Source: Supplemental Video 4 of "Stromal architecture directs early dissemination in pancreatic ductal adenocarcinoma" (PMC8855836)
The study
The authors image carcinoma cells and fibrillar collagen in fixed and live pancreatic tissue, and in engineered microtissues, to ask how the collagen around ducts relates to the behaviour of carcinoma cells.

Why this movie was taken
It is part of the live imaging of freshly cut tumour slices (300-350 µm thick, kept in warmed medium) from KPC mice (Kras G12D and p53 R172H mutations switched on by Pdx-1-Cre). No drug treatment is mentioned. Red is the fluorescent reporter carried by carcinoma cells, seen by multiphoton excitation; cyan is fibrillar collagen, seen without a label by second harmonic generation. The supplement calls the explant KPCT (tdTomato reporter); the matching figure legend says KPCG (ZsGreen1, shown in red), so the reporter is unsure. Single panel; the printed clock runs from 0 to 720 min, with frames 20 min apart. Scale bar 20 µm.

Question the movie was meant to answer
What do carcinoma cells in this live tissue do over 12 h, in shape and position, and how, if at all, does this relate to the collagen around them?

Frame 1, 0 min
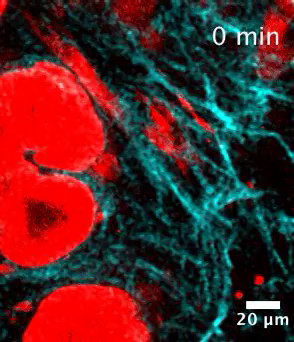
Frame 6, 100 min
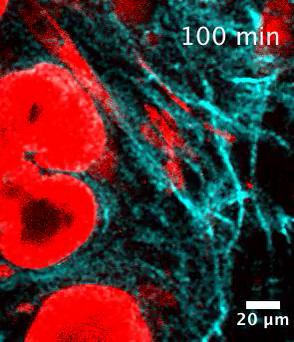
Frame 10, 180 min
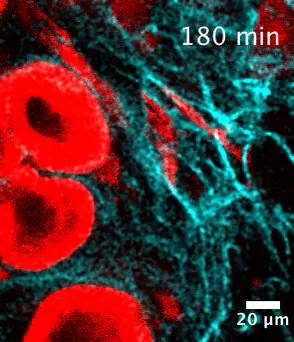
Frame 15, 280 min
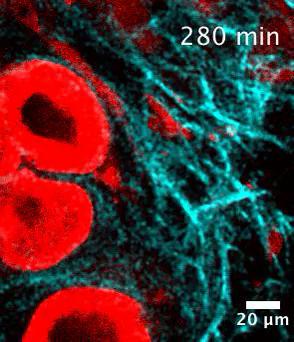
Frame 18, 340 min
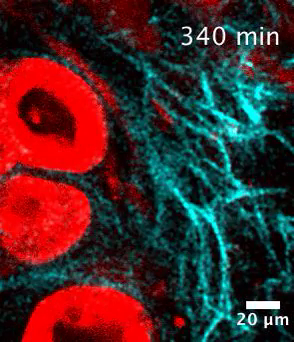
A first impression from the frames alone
A stromal carcinoma cell pauses and forks at a collagen crossing, then runs off much faster once its rear is free. Seen: a body about 75 µm long lies along the bundle, its front forks where fibres cross (140 min), one prong becomes a pointed front while the other stays a stub, and a single spindle then travels at roughly 60 µm/h, against about 24 µm/h during the approach. Established: aligned fibres guide mesenchymal-like cells, and rear release can limit speed. Inference: the crossing may be a decision and storage point, where competing adhesions or a tight pore hold the cell until the rear lets go. A depth change between 180 and 200 min may inflate the first step, but the steps from 200 to 260 min are still long.

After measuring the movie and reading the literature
Tumour cell speeds past a collagen crossing
In one event, a tumour cell slid along a collagen bundle, lay across a fibre crossing with a forked front and left about twice as fast, but red material was already at the crossing and the imaging plane shifted just as the cell sped up, so the movie does not show that the crossing held it back.

A carcinoma cell that hesitates where collagen fibres cross and then darts away would be an attractive picture of how matrix geometry times invasion. The central claims cannot be tested here: there is one event at one crossing, no second crossing in five other movies, no nuclear or membrane marker and no volume data. What follows concerns this one event.

What is seen: between 120 and 160 min a continuous red body 70-75 µm long lies along the bundle. At 140 min its front is forked at the crossing; the lower prong becomes the leading point and the upper stays a stub. The centroid moves 29-35 µm/h from 140 to 180 min and 52-80 µm/h to 260 min. The front, measured without masking the tail, also roughly doubles its steps. The rear gathers pace from 140 min, shortly before the fastest steps. Small fragments stay at the crossing and fade by about 300 min; they are not collagen leak.

What speaks against the story: red material was at the crossing from the first hour. A 32 µm spindle lay along the bundle at time zero, and its tip stayed within 73-85 µm along the path for two hours. A second streak came in behind it. At 60-100 min the gap between them, 3-8 µm, is at background level; only at 120 min are they continuous. The upper prong sits where the earlier tip was. This is either one long cell with its middle out of plane or a follower meeting a resident cell or shed process. The body did not move between 120 and 140 min, then advanced at every step; the long stall is that of the tip.

The speed-up also starts as the view changes: the lumen of the upper lobe grows more than fourfold over 140-200 min and the neighbouring cell nearly halves at 180-200 min, as a depth change would give. Later steps are still long, but red halves at 240 min, so they are not clean either.

Figure 3C shows this event as one cell moving rapidly on a fibre, without the 140 min frame; the passages read give no speed, fork or crossing. The nearest known work, on patterned networks, already describes competing arms and stick-slip shortening at junctions; fast rear retraction in matrix is also known.

The best reading is an ordinary stick-slip, contact-guided passage, about 50%, with a two-cell encounter at about 35%. That the crossing is a decision or storage point, or that rear release causes the speed, is untested inference. Volumes every few minutes with a nuclear marker, over many crossings, would settle it.

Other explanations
1) Two cells, or a cell plus a shed process: a resident sits at the crossing, a follower arrives and passes it; the fork is two overlapping tips. FOR: separate pieces in frames 4-6, the upper prong at the resident's tip position, residue there after departure. AGAINST: continuous red in frames 7-10, thin linking streaks in frames 3-5, short gaps, residue much smaller than the 32 µm spindle. About 35%. 2) Depth change explains the whole speed-up. FOR: lumen and neighbour-area jumps in frames 8-11, red halving at frame 13. AGAINST: centroid steps of 17-26 µm and front steps of 11-24 µm in frames 11-14, when lumen area is roughly steady. About 10%; more likely it inflates the 180-200 min step. 3) Tight pore or nuclear jam at the crossing. FOR: the body is thin there. AGAINST: the centroid crosses during its fast steps, no standstill at the crossing; no nucleus visible. About 5%. 4) Host cell carrying engulfed reporter: no marker, not excluded, about 5%. These overlap, so the figures need not sum to 100%.

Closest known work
Nearest, PMC12757058 (opened): macrophages and endothelial cells on hexagonal networks grow competing arms at junctions, losing arms retract, and cells cycle between long and 'stick slip' short states after losing grip of a junction. Same: fork, losing arm, sudden shortening. Differs: micropatterns, other cell types; speed drops after the snap there, whereas this spindle stays fast. Left as new: only one possible example in live tumour tissue. PMC6863396 (opened): rear retraction in 3D matrix is a fast process that maintains migration, via caveolae and RhoA; no junction. PMC5809563 (opened): U251 glioma cells move faster and more persistently on single or parallel fibres than on crossed nets; separate geometries, not one cell passing a crossing. PMC11062138 (opened), review of 1D lanes: stick-slip and front-rear dynamics, noting little reduction of protrusion by inefficient tail retraction, a caution against the rear-release idea. PMC8234170 (opened): fast single carcinoma cells on thin collagen fibres in vivo; no crossing analysis in passages read. PMC10150694 (abstract only): neutrophils resolve competing fronts at bifurcations late. PMC6941913, stick-slip on 1D lines, was not available.

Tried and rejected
Lateral drift as the cause: at most 0.8 px per frame. Collagen bleed-through as the cause of the stub: rejected, red falls to 1-5 while collagen stays as bright. Saturation: under 5% of cell pixels at or above 250. A long standstill of the whole body: not supported from frame 8 on (6 of 6 steps forward), but one step, frame 7 to 8, was zero. A nuclear jam: no standstill at the crossing and no nucleus seen. Component tracking in frame 14 failed because the region mask cut the cell out, so the path measurement was used. The path centroid in frames 11-14 excludes material left behind, which can push it forward; the mask-free front was used as a check. Frame 15 was not used for speed because the cell is fading. The gap test was checked by its own positive frames, 7-10, where it reports continuous signal.

